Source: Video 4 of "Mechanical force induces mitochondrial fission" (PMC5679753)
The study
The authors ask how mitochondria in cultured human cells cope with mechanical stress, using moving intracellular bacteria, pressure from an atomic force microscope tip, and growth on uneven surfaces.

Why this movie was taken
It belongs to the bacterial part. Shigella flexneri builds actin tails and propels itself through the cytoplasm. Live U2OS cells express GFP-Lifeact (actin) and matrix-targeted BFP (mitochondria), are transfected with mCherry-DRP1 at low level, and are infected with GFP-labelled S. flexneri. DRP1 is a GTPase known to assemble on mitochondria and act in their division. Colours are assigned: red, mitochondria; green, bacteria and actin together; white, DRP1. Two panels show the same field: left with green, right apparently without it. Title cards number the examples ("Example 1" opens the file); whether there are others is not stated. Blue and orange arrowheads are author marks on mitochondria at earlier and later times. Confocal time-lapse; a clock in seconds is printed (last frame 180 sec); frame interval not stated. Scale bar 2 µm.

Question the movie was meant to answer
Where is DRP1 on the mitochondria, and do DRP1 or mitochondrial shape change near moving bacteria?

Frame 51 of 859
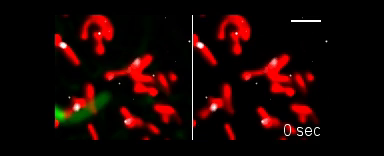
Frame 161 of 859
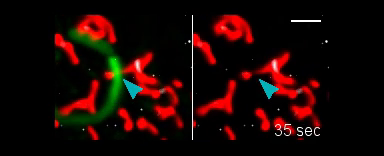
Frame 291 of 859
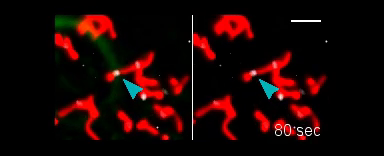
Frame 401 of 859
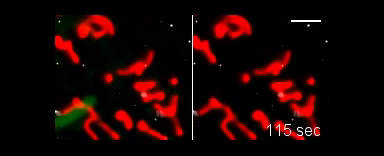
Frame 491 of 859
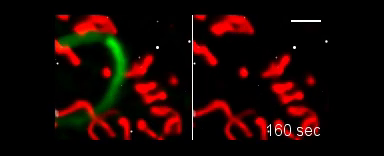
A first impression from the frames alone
The 'second' Shigella repeats the first one's path about 120 s later and may be the same bacterium circling back. The leading tip is at nearly the same place at 0 and 120 s, 10 and 130 s, 25 and 145 s, and 35 and 155 s. Body length, curvature and the dense tail behind a dim body also match; the paths differ only slightly at the end (40 vs 160 s). The visible arc is about 5-6 µm across, so a full circle would be about 18 µm. At the noted speed of about 6 µm in 35 s, one lap would take roughly 105 s, close to the delay seen. The first bacterium leaves on the same side that the next one enters. Actin-propelled bacteria are known to follow curved or circular paths. If this is one bacterium, the two crossings are not independent tests and the same mitochondria are being hit repeatedly. A follower guided along a cleared or actin-marked lane would be equally interesting, although tail signal on the path is almost gone by 100 s. The notes treat this as a second bacterium.

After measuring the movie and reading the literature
One Shigella probably circles back past same mitochondria
In one cropped movie a bacterium crosses the same mitochondria twice, about two minutes apart, along nearly the same curve; its return is never seen, but it is probably one bacterium driving in a circle, as one uncropped movie in the same paper plainly shows.

A Shigella bacterium pushes through a U2OS cell on an actin tail, bends left across a thin mitochondrial arm and leaves the cropped field. About a minute later a bacterium comes in below and does the same. Is it the same one? The test that would settle it, following it outside the crop, cannot be run on the published file. What follows rests on two crossings in one field.

The repeat is real. Images are 5 s apart, apart from marked holds. Of four lags tried, 120 s fits best, with a mean tip offset of 0.49 µm. The dim body measures 3.05 and 3.08 µm; speed is 0.164 and 0.170 µm/s; brightness agrees. It is not a replay: the mitochondrial arm has been cut meanwhile and the second loop is tighter (radius 2.76 against 3.00 µm; 2.39 against 3.17 µm from tips alone).

The return is inferred. The tip leaves at upper left at about 45 s and one enters at lower left at 100-105 s. Joining the headings needs roughly 9-12 µm, or 55-73 s, against about 55-60 s seen. Continuing the fitted circle instead gives only about 33-42 s, too short. Tested on Video 1, circle fitting predicted hidden time poorly (0.91 ± 0.35), so the first reader's 105 s estimate is weak evidence. A return is feasible, not demonstrated.

The strongest support is Video 1, one of five other movies opened. In full view, one bacterium makes 1.97 turns on a 5.7-5.9 µm radius in 590 s, and its second lap lies a mean 1.22 µm from its first. So orbiting happens, and it need not be more exact than the passes here. I put one circling bacterium at about 75%.

A chance look-alike is not excluded; body-length spread among other bacteria was not measured. A follower on an actin lane is less likely: a little actin persists at 120 s, but the second path departs by about 1 µm at both ends. No older arc is visible at 0 s. Why the path curves was not tested.

The paper prints these data without remark that I found: Fig. 1D includes the second crossing at 130 s, and Fig. 1A the circling bacterium. Its statistics count constriction events, 23 with 13 fissions, not bacteria; if one orbiter supplied several, those would not be independent. That is a caution, not an error shown: the marked fission follows the first pass and precedes the second. The source's own Video 1 is the nearest known case; curved actin-driven paths are known elsewhere.

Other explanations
1. A second, similar bacterium enters by chance on the same curve (about 17%). For: other bacteria occur in these cells, two move together in Example 2, the return is cropped, and the two loops differ in fitted radius. Against: path, handedness, length, brightness, speed and a workable gap time must all match; nothing else enters between 45 and 100 s. Not excluded.

2. A follower, such as a sister cell, guided along an actin-marked or cleared lane (about 7%). For: about 4-9 grey levels of actin remain on the arc at 110-120 s, and the paths agree within 0.4 µm in mid-arc. Against: pass 2 is about 1 µm off at both ends, including the upper end where residual actin looks strongest; Video 1 shows orbiting without a follower. Not excluded.

3. Repeated or spliced frames (under 1%). Mitochondria are remodelled between the passes (arm cut by 90 s), DRP1 spots differ, and the second loop differs.

4. Long-standing stable orbit. Not supported: no earlier arc is visible at 0 s, although a 120 s old one would be only just detectable (3.7 vs about 1).

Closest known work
Nearest: PMC5679753 (source; opened). Fig. 1A/Video 1 shows the same behaviour uncropped. Differs: larger orbit (5.7-5.9 vs about 2.8-3 µm), no DRP1 label, not commented on. Left as new: only the reading that Example 1's two crossings are probably one bacterium.

PMC11796396 (opened): Rickettsia parkeri RickA-driven motility is slow and on curved paths. Same: curved actin-based motility in cells; differs: species, no repeated organelle hits in the passages read.

PMC3486854 (opened): actin-propelled beads follow curved trajectories, ascribed to random events in the actin network. Differs: beads, mild curvature.

PMC6363384 (opened): Listeria keeps direction over a few minutes and can ricochet off cell borders; no circling found in the passages read.

PMC2699634 (opened): Listeria speed and polarity; nothing on circles in the passages read.

PMC4931556 and PMC10264824 (search abstracts only): Shigella, mitochondria, septin cages, mitochondrial fragmentation; no circling in the openings shown.

Circular actin-based paths of Listeria are recalled from memory; no paper opened here confirmed them.

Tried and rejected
Frame duplication: rejected by frame differences and mitochondrial change. Lap time from a circle fitted to the visible arc: about 104-113 s, shorter than the 120 s lag, and the method failed as a precise predictor on Video 1 (0.91 ± 0.35). Faint fibre at upper right at 0 s as an earlier lap: it lies outside the arc and the arc itself carries no signal. Video 5 as an uncropped version of this field: different field. Extra damage from the second pass: not scored; the marked arm was already cut by 90 s, before the second pass. Not run: body-length spread across other bacteria; orbit frequency across cells; tracking in the uncropped field (not available).

